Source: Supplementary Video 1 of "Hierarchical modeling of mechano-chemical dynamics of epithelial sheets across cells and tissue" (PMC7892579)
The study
The authors build mathematical models, one treating cells as particles and one treating the tissue as a continuum, to connect the activity of the signalling kinase ERK, cell mechanics and collective migration in epithelial sheets. Live imaging accompanies the models.

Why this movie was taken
It is the live-imaging example, not a simulation. The cells are most likely MDCK epithelial cells, the line named for the paper's main imaging figure; the movie's own legend does not name them. They express a FRET-based ERK biosensor that is localized only in the nucleus, so the cytosol is not seen. In the main figure, red means high and blue means low ERK activity; the same colour code is assumed here. It is a single panel with several separate groups of cells on a dark background. The printed clock, turned on its side, reads hours and minutes, from 00:00 to 12:00; 241 frames imply about 3 min per frame. No scale bar is given and no treatment is stated.

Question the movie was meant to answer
How does ERK activity vary over space and time within these groups of cells, and how, if at all, does it relate to cell movement?

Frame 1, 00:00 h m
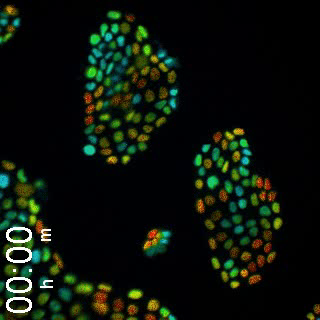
These are islands of epithelial cells, probably MDCK, each a cohesive sheet with a free margin where cells can spread onto bare substrate. Only nuclei are visible because the FRET sensor is confined there; each one reports the local balance between ERK phosphorylating the sensor and phosphatases reversing it, while the cell bodies and junctions that link neighbours go unseen. In other MDCK work, ERK is driven through EGFR, Ras, Raf and MEK, and an active or stretched cell can activate its neighbour through shed EGFR ligands and mechanical pull. Activity then travels as waves, and ERK-dependent contraction helps cells move against the wave direction. The movie asks whether such coupling operates here.

At the start, ERK activity is uneven but not randomly scattered. In the elongated island beside the small cluster, highly active cells sit together along both flanks and toward one end, around a mostly low core. The largest fully visible island has a broad low-activity domain in one half, yet a run of neighbouring margin cells is high, and other margin cells are low, so being at the edge does not by itself set ERK. The small cluster, its nuclei crowded and overlapping, is split into high and low sides. These patches suggest local coupling, but one frame cannot show propagation or migration.

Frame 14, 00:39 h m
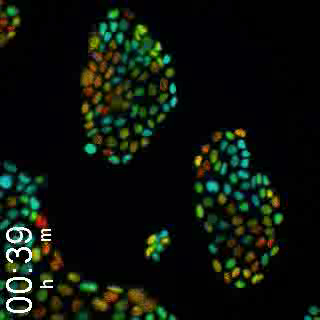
ERK activity is now spreading between cells in the largest fully visible island. The high run on its margin extends over about half an hour, climbing along that flank toward the tip and several cells inward, while moderately active cells toward the opposite side fall. Activity climbs clockwise as viewed, whereas margin nuclei creep counterclockwise by about a third of a nuclear length, so it passes through cells rather than being carried by them. This strengthens the case for local coupling, probably relayed by EGFR ligand release and pull on neighbours, although near-synchronous independent pulses could contribute. The elongated island's nuclei turn counterclockwise too, so both islands are already rotating.

Some high margin cells are dividing. Two enlarged nuclei on that flank rise and then lose their compact signal, at about 00:21 and 00:39, as expected when the nuclear envelope breaks down and frees the sensor. The common EKAREV sensor also responds to CDK1 and rises just before mitosis in MDCK cells (PMC8548211), so these rises may not report ERK.

In the elongated island, the tight high group on one flank switches off while cells on the opposite flank switch on, and the small cluster's high side relaxes to intermediate. Such declines imply that phosphatases and negative feedback outpace ERK within tens of minutes.

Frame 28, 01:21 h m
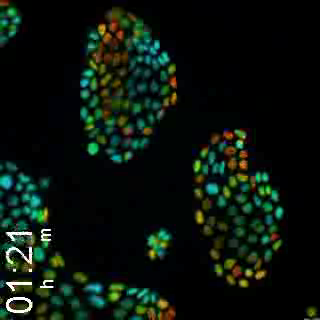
ERK activity now travels as a band with a front and a recovering rear. In the largest fully visible island, margin cells that were high switch off first; their inner neighbours stay active or rise, and so do cells toward the tip, leaving an active strip several cells inside a low rim. Two of the cells that switch off have just divided: each diffuse patch is replaced by a pair of low nuclei, by about 00:57 and 01:21, so part of this low rear is mitotic exit rather than feedback. Elsewhere it probably reflects negative feedback, which in excitable systems leaves cells briefly refractory and keeps a wave moving forward.

A separate group starts on the opposite flank, where one margin cell fires at about 00:45 and its neighbours follow by 01:12. In the sheet along the movie's edge, two margin cells that had gone diffuse near 00:21 become narrow low nuclei by about 01:00, while cells further along the margin switch on. In the elongated island, a group beside the notch fires as much of the core quietens, and edge cells at the large sheet's inward corner stay high for over 20 minutes.

Both islands keep turning slowly counterclockwise, against the climb of activity toward the tip. The ordered handover weakens the independent-pulse explanation, though it cannot separate EGFR-ligand relay from mechanical pull.

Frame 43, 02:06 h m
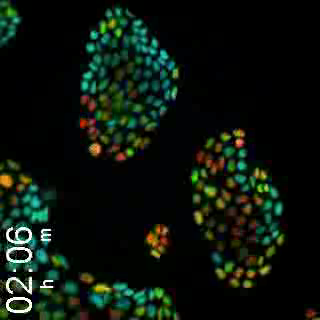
ERK activity moves on to cells that had been low, while the cells it leaves recover. In the largest fully visible island, the inner active strip fades and most of the far half is low by about 01:51. The group on the flank facing the elongated island meanwhile hands activity clockwise: cells at the end away from the tip switch on, then the corner, then margin cells up the other flank. That step-by-step order again supports neighbour relay. Part of this flank is firing a second time after roughly an hour of silence, which limits how long its refractory period can be.

The corner cell deserves caution. Its nucleus is large and rounded, like the cells that divided earlier, and it rises to high within about 10 minutes, so CDK1 before mitosis could contribute as well as the arriving wave.

In the elongated island, activity crosses the neck as the earlier high side falls, and core cells then rise while one flank stays low. The small cluster turns almost uniformly high between about 01:42 and 01:51. It is probably so few cells wide that a relay reaches all of them almost at once, although a shared trigger is possible.

Margins hardly advance, but the nuclei of both islands circulate counterclockwise by about a quarter of a nuclear length, against the wave.

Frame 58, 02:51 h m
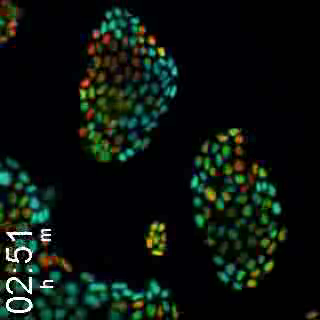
ERK activity sweeps through the largest fully visible island as a travelling wave. From the active corner it runs clockwise along one flank, passing about half a dozen cells by 02:30, then spreads inward. By 02:51 the upper interior and both upper flanks contain active cells, while the starting corner recovers. This again fits neighbour relay with inhibition behind the front. An opposite-margin cell was already rising around 02:30, however, so a second start site is possible.

The large-nucleus corner cell enters mitosis. It stays high and rounded until about 02:21, then its compact signal is replaced at 02:24 by a diffuse patch, as expected when nuclear-envelope breakdown releases the sensor. Compression hides the exact moment, and two separate daughters are not yet resolved.

The elongated island's core and the small cluster relax. In the neighbouring sheet, the large-nucleus edge cell switches off while cells further inside briefly rise, and the inward corner activates later.

Margins remain nearly stationary, but nuclei in both islands still shift counterclockwise, by about a fifth of a nuclear length, against the wave on this flank. The front moves many times faster than the cells, so they are not carrying it.

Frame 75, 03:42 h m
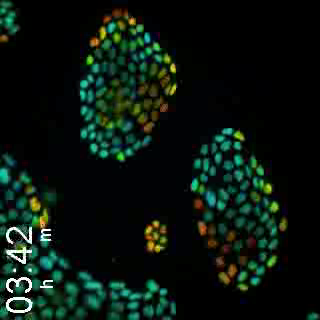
ERK activity keeps moving into resting tissue while the cells it has just used fall silent. In the largest fully visible island, it fills the upper interior by about 03:00, runs down the previously low flank over the next half hour, and reaches the low cells at the tip by 03:42. The opposite flank and the upper interior, recently active, are then mostly low. This branching into rested cells fits an excitable relay, with negative feedback probably blocking return. Along the rim the wave has now gone about once around the island, clockwise, in a little over two hours.

In the elongated island, one active group passes along the notched flank and fades, while another starts at the far end around 03:18 and climbs the opposite flank and nearby interior. A gap of low cells separates them, suggesting independent start sites. The small cluster rises again as a unit. In the neighbouring sheet, the inward corner recovers while a separate edge group stays active over 20 minutes.

At the mitotic corner, two compact low nuclei replace the diffuse patch by about 03:10, completing a division that began with one large nucleus.

Nuclei in both islands still drift counterclockwise, but slowly, so a strong rim wave is not matched here by fast rotation.

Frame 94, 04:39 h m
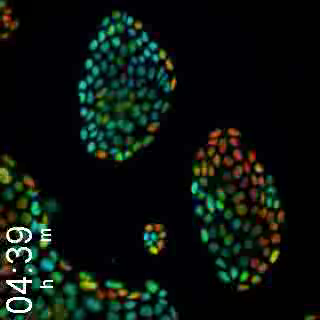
ERK activity crosses the elongated island in its most extensive wave so far. The active group at its far end climbs the flank beside the small cluster, reaching upper flank cells around 04:00 and the opposite tip by 04:21, while another arm crosses the core to the far flank. By 04:39 the tip half and far flank are active, and the starting flank is mostly low. The front passes roughly one cell every five to six minutes, consistent with neighbour relay plus inhibition behind it. Its nuclei meanwhile turn counterclockwise by about a third of a nuclear length, against the climbing arm.

Near the notch, one margin nucleus goes diffuse by about 03:54, probably followed by a second, and compact low nuclei stand there by 04:39. These are probably divisions, so the brief high signal there may be mitotic rather than part of the wave.

In the largest fully visible island, the tip switches off between 04:00 and 04:12. Activity runs along the margin at the other end, and several flank cells fire again less than an hour after their last pulse, supporting a short refractory period. Rotation is at its slowest there.

In the neighbouring sheet, the inward corner starts a pulse around 04:12 that moves along the margin as its first cells dim. The small cluster splits into high and low cells, so its synchrony is not fixed.

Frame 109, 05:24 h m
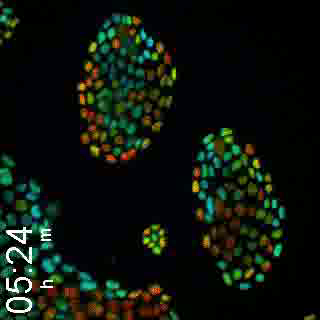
ERK activity is re-entering recovered tissue in the largest fully visible island. A pair of active margin cells near one corner at 04:48 is followed by their neighbours, and by 05:24 the long flank that was low is active two to three cells deep. Some cells halfway up that flank were already on by 05:09, so the relay probably had more than one start site. A second group spreads inward from the opposite flank, leaving the core between them mostly low.

In the elongated island, the active tip holds until about 05:00 and then falls, while activity moves through the core to the flank beside the small cluster. That flank was active roughly an hour earlier, which again fits a short refractory period.

In the neighbouring sheet, activity appears behind the margin from about 05:00 and expands through many inner cells as the rim quietens. The sheet's other arm ends low, though compression may exaggerate how suddenly.

The small cluster becomes mostly high, then eases. Margins advance little, but nuclei in both islands keep circulating counterclockwise, by a fifth to a third of a nuclear length, opposite to the climb of activity from the corner.

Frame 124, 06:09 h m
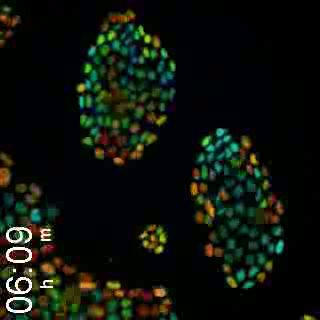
ERK activity now runs outward from tissue interior to free margin, most clearly in the neighbouring sheet. The inner cells active at 05:24 pass it to a cell behind the inward corner by 05:30, then to a corner cell by 05:39, and over the next 20 minutes the adjoining rim switches on while many inner cells recover. A separate group at the end of the sheet's arm, led by a large-nucleus cell, starts around 05:39–05:48 and reaches a few neighbours by 06:09. The low cells still between the groups argue for a second start site.

The elongated island does much the same: its core falls quiet as cells by the notch and on the opposite flank fire. In the largest fully visible island, the active flank recovers after its pulse climbs clockwise toward the tip, though compression probably sharpens the drop near 06:00.

In other MDCK work ERK activity passes from the front of a migrating group to its rear (PMC12377714), so outward waves would not be expected to promote spreading, and margins indeed advance little. The clockwise rim wave is different: beneath it, the largest island's nuclei move counterclockwise about twice as fast as in the previous interval, by some 40% of a nuclear length. That speed-up is visible, but nothing here shows the wave causes it.

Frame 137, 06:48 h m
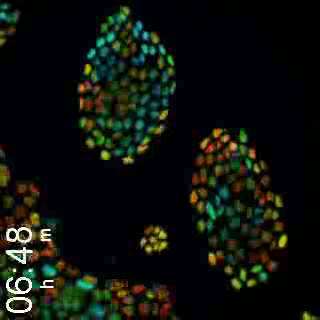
ERK activity is now entering the elongated island's resting ends from its active flanks. The low tip starts switching on around 06:21 and is mostly high by 06:36, probably fed by both shoulders. Activity also passes from the notch down that flank and into nearby interior cells by 06:36–06:48. Meanwhile, cells partway along the flank beside the small cluster fall. The tip was last active near 05:00, so it fires again after about 90 minutes. This inward spread shows that the outward direction I noted earlier is not a fixed rule.

In the neighbouring sheet, a formerly low arm cell fires by 06:15. Its low neighbours follow, filling the gap between the two groups, while the corner cells decline from about 06:21. The two fronts probably met there, although compression exaggerates the change at 06:36.

The largest fully visible island's end groups mostly fade as a small flank group rises by 06:36. The small cluster stays high. Both islands rotate counterclockwise by about 40% of a nuclear length in these 40 minutes. The elongated island's rotation quickens although activity there enters from both sides, so its local waves do not all run against its cells.

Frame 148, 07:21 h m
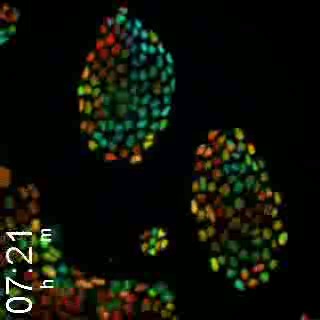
ERK activity is again travelling as a wave through the largest fully visible island. The small flank group noted at 06:36 passes activity up its flank toward the tip: cells partway along rise by 07:06, and the upper flank and adjacent interior are high by 07:15. The starting cells ease to intermediate, while the opposite flank stays low. About four or five cells are recruited in half an hour, again fitting neighbour relay, although a compression refresh probably sharpens the 07:15 jump. A few cells on the margin away from the tip also rise, probably from a separate start.

In the elongated island, the formerly low core and adjoining flank switch on from about 07:06, while cells behind the tip and toward the far end quieten.

In the neighbouring sheet, a low cell at the inward corner rises by 06:54, another by 07:06, and the interior behind is high by 07:21 as the arm's end declines. The small cluster becomes mixed.

Margins advance little, but nuclei on the wave-carrying flank move away from the tip, against the wave, as part of the island's counterclockwise rotation. The elongated island turns in the same sense, by about a third of a nuclear length.

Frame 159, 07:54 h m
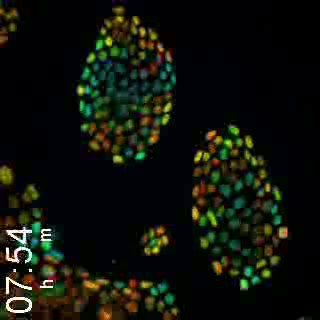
Two ERK fronts are now advancing through the largest fully visible island from opposite ends. The wave on the upper flank reaches the tip by about 07:36 and rounds it, so by 07:48 the formerly low shoulder opposite is active while the starting flank is low. At the other end, the margin cells that were high at 07:21 quieten as cells a few rows inward and up the adjacent flank switch on. The low core still separates the fronts. Turning around the tip into rested cells fits neighbour relay with inhibition behind, and the second front supports the separate start suspected earlier; compression exaggerates the jump at 07:48.

In the elongated island, the active core recovers by 07:48, while the previously low upper interior rises and one flank stays mostly active. The neighbouring sheet's inward-corner cells decline progressively from about 07:27, although tissue behind them remains active. The small cluster becomes mostly high again.

This wave rounds the tip clockwise while nearly all margin nuclei in both islands circulate counterclockwise, by about a third of a nuclear length. Rotation, not outward spreading, is the movement that accompanies these waves, although speed does not visibly change as the front passes.

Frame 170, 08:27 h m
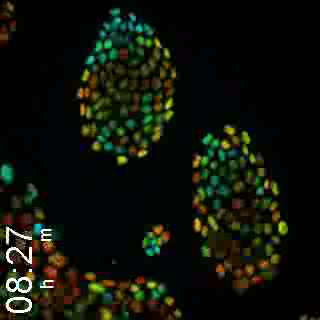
ERK activity is now filling the low core of the largest fully visible island from its active ends. Core cells begin to rise around 08:06, the flank that was low follows by about 08:12, and by 08:27 activity runs from flank to flank across the middle. Behind it, the tip falls low from about 08:12 and many cells at the opposite end recover. The two fronts noted earlier have probably met, although a compression refresh sharpens the change at 08:24.

In the elongated island, the upper part of the notched flank quietens while the low core beyond it and the resting far end switch on, the far end from about 08:12.

The neighbouring sheet shows the clearest relay: at the inward corner one low margin cell rises by 08:00 and the next by 08:12, while the following cell is still low. This corner was active about an hour ago, again fitting a short refractory period. The small cluster splits into high and low sides.

Both islands keep turning counterclockwise, by about a third of a nuclear length. The largest island's rotation holds steady while activity fills its core rather than circling the rim, so rotation does not depend on a rim wave at every moment.

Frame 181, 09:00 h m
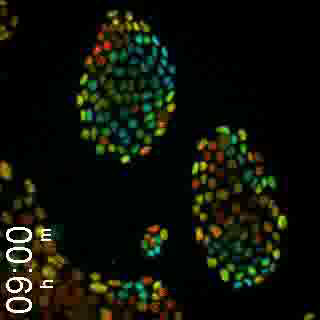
ERK activity is moving up one flank of the largest fully visible island and leaving the other. As the flank away from the elongated island eases, cells on the shoulder above it begin to rise around 08:42 and are strongly active by 08:54, and the resting tip reaches intermediate by 09:00, although compression sharpens that last step. The opposite upper flank falls progressively from about 08:33. The bridge across the middle has therefore resolved into a one-sided wave entering recovered tissue, as neighbour relay with inhibition behind the front predicts.

In the elongated island, inner cells near the flank facing the small cluster switch on by 08:42, and activity climbs to the upper shoulder by 08:54–09:00. The far end declines from about 08:48, and cells at the notch also quieten.

In the neighbouring sheet, the large-nucleus cell at the arm's end switches from low to high within about 12 minutes, ahead of its low neighbours. The small cluster remains split.

In both islands activity climbs clockwise while nuclei on the same flanks move the other way, by about a third of a nuclear length in the largest island and slightly more in the elongated one. The pairing recurs, but remains a correlation.

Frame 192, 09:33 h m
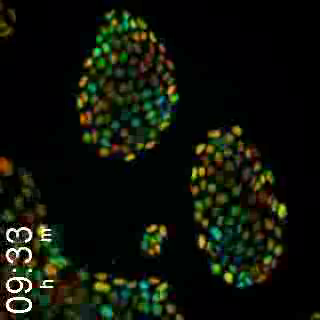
ERK activity now travels around the rim of the largest fully visible island while its cells circulate the opposite way. From the active shoulder, activity crosses behind the tip by about 09:12, then runs down the low flank facing the elongated island, recruiting roughly half a dozen cells by 09:33 as the starting shoulder falls low. That flank began declining near 08:33, again implying a short refractory period.

Nuclei on opposite flanks shift in opposite directions, in both this island and the elongated one, by about a third of a nuclear length on average and up to half or slightly more on the fastest flanks. The small cluster turns too while its centre stays put. This is collective rotation, counterclockwise as viewed, under a clockwise wave. Movement against the wave fits other MDCK work, where ERK activity spreads from the front of a migrating group to its rear (PMC12377714), but is only a correlation here.

In the elongated island, the low notched flank rises by about 09:18, while one large-nucleus inner cell switches off within roughly 20 minutes, showing single-cell recovery. The small cluster's low end turns on, and parts of the neighbouring sheet quieten.

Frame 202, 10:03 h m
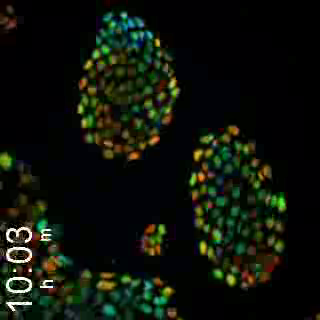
ERK activity is sliding down the flank of the largest fully visible island that faces the elongated one, with recovery close behind. The tip turns progressively low, the upper flank follows from about 09:54, and the previously low cells further down rise to intermediate or high. The strongest loss thus sits where the wave has just passed, as expected if negative feedback shuts cells off after firing.

Nuclei keep circulating in both islands, by roughly a third to half of a nuclear length: on the flank carrying the wave, they move toward the tip, against it. The elongated island rotates in the same sense. There, core cells and the notch quieten while the far end switches on by 09:39, but I cannot trace a continuous relay. The rotation persists through changes in the local wave pattern, so ERK waves need not be its only cause.

In the neighbouring sheet, the large-nucleus arm-end cell finally falls between 09:48 and 10:03, after roughly an hour's activity, so pulse length varies between cells. The small cluster's high and low sides swap.

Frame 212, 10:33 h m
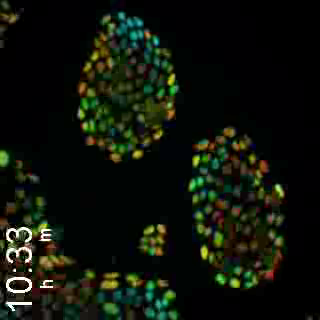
ERK activity is moving into the resting core of the elongated island from its active far end. Core cells just inside that end rise by about 10:12, and by 10:33 activity reaches mid-core cells and some nearer the tip, while several far-end margin cells fall. The flank facing the small cluster declines progressively from about 10:18. This again fits neighbour relay with recovery behind, although compression blurs many core nuclei, so the front's speed is uncertain.

In the largest fully visible island, the shoulder away from the elongated island reactivates between 10:12 and 10:24, roughly an hour after falling low. Activity appears to climb from the active flank below while the other side of the tip stays low and the opposite end eases.

Both islands keep rotating in the same sense. Along the reactivating flank, nuclei drift away from the tip, against the apparent wave, consistent with coupling but not proof of cause.

The neighbouring sheet's arm end stays mostly low, and the small cluster becomes more uniformly intermediate to high.

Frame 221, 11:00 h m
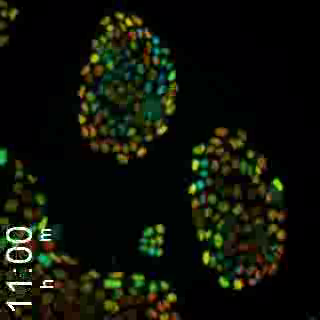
ERK activity reaches the resting tip of the largest fully visible island, probably relayed from the active shoulder noted at 10:33. Tip cells are still largely low at 10:36, begin rising by 10:42 and are high along the margin by 10:48, while inner cells behind that shoulder and much of the core become low. The upper flank facing the elongated island has not yet been recruited. This again fits neighbour relay with recovery behind, although a compression refresh near 10:48 makes many changes look simultaneous.

In the neighbouring sheet, the arm's end returns to high activity about an hour after its large-nucleus cell fell, whereas one inward-corner cell declines through intermediate at 10:42 to low. The small cluster falls mostly low. The elongated island's interior becomes more uniformly active, leaving a low group on its upper flank.

Both islands keep rotating in the same sense: end and flank nuclei shift by about a third of a nuclear length, up to half on the fastest flanks. The large island's tip cells thus move against the apparent wave, still only a correlation.

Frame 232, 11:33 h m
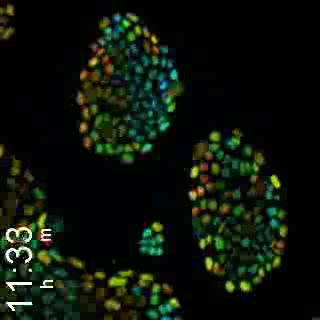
ERK activity switches on the last resting pocket of the elongated island while most of the surrounding tissue recovers. On the upper flank facing the small cluster, one low cell just behind the margin becomes high by 11:06, and the low cells above it follow by about 11:18. Interior and opposite-flank cells fall from about 11:12, although compression exaggerates the drop at 11:24. Cells that missed the last pulse were probably rested enough to respond as their neighbours entered negative feedback.

In the largest fully visible island, the tip falls low after roughly half an hour, and a few upper-flank cells facing the elongated island are now high. The wave has therefore partly rounded the tip, while cells below on that flank and nearby core stay low and the opposite flank remains active. On that low flank one margin cell loses its compact nucleus from about 11:03 and bulges outward, high and then fading, so it is probably dividing rather than leading a wave.

The neighbouring sheet's arm end falls again as an inward-corner cell rises; the small cluster is mostly low. Rotation continues in both islands, against both apparent wave directions, which still does not establish cause.

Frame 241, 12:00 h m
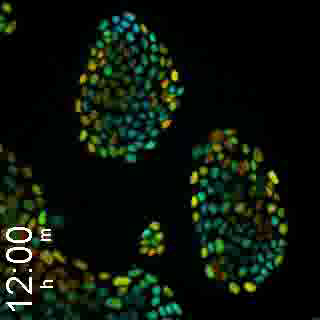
The ERK wave has now rounded the tip of the largest fully visible island and is running down the resting flank that faces the elongated island. Margin cells there begin rising by about 11:48, and by 12:00 activity reaches well down the flank. The tip behind it is low and the opposite flank is easing, again fitting neighbour relay with negative feedback behind the front. A compression refresh probably exaggerates the final step. Small low nuclei replace the diffuse margin cell on this flank, as after a division.

In the elongated island, activity climbs from the upper flank facing the small cluster into the tip from about 11:42, and that flank then falls. The small cluster switches on from one end by 11:42 and is mostly intermediate to high by 12:00, so this time its cells are recruited in sequence. The neighbouring sheet's arm end is mostly low.

Nuclei at the elongated island's far end and flanks keep shifting in the same rotational sense, against the wave on the flank facing the small cluster. Over twelve hours, then, both islands have turned counterclockwise by roughly 55–60 degrees, faster in the second half, while rim waves in the largest island ran mostly clockwise. Outward spreading is small there and moderate in the elongated island, whose footprint is about a quarter larger. The opposed directions fit ERK-guided movement but do not prove it.

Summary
These are epithelial islands, probably MDCK, in which each nucleus reports its own kinase–phosphatase balance. ERK behaves like an excitable signal: a cell fires, probably recruits its neighbours through EGFR ligand or mechanical pull, then falls quiet, probably under negative feedback. In MDCK sheets, removing four EGFR ligands suppresses such waves markedly but not completely (PMC8548211). At 00:00 activity was patchy. By 01:21 it moved as bands with recovering rears, and between about 01:00 and 03:40 one wave circled the rim of the largest fully visible island clockwise. At 04:00–04:39 another crossed most of the elongated island, roughly one cell every five to six minutes. Rim pulses lasted about 40 minutes and recurred about 100 minutes apart, with around 45–60 minutes of silence between. Start sites varied, and interior activity spread inward and outward, but the largest island's rim waves ran mostly clockwise throughout, including rounding the tip at 07:21–07:48 and 11:33–12:00. The small cluster fired sometimes as a unit and sometimes split. Throughout, nuclei in both islands circulated counterclockwise, turning roughly 55–60 degrees in all, about twice as fast in the last three hours as between 03:00 and 06:00.

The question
The movie shows clearly that ERK varies in space and time: patches at 00:00, activity filling the tip while the rest recovers at 03:42, one active and one silent flank at 07:21, and a low tip behind a rounding wave at 12:00.

It also shows how the waves relate to movement: cells rotate against the prevailing wave. In the largest island, clockwise waves dominate in both halves of the movie. In the elongated island the clockwise bias is clear for the first six hours and uncertain later, although rotation is then fastest. The movie's own legend reports the same opposed pairing, and it fits front-to-rear ERK propagation in other MDCK work (PMC12377714). The front moves more than ten times faster than the cells. Nothing perturbs ERK, rotation continues when waves are disordered, and speed does not obviously follow each pulse, so this is correlation, not cause.

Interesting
Both islands rotate in the same sense, and the small cluster turns that way too. This could reflect intrinsic cell chirality or chance; so few islands make shared handedness only suggestive. Tracking nuclei in many islands, with and without MEK or myosin inhibitors, would test handedness and whether ERK sustains rotation.

The islands round up more than they spread. Both become less elongated, and the elongated island's notch has largely filled by 12:00; its footprint grows by about a quarter, against under a tenth for the largest island. A contractile actin cable at the margin, proliferation or substrate confinement could contribute; imaging actin, cutting the edge by laser and checking the substrate would distinguish them.

Several high cells are dividing cells. At least three margin nuclei in the largest island, and two in the neighbouring sheet, go diffuse and are then replaced by compact low nuclei. In the largest island's three, the nucleus is visibly enlarged and rises first. EKAREV-type sensors respond to CDK1 before mitosis (PMC8548211), so such rises may not be ERK; the sensor version here is not stated. A MEK inhibitor or a CDK1-insensitive sensor would separate the two. Proliferation could explain the smaller nuclei seen late, but compression prevents a reliable count.

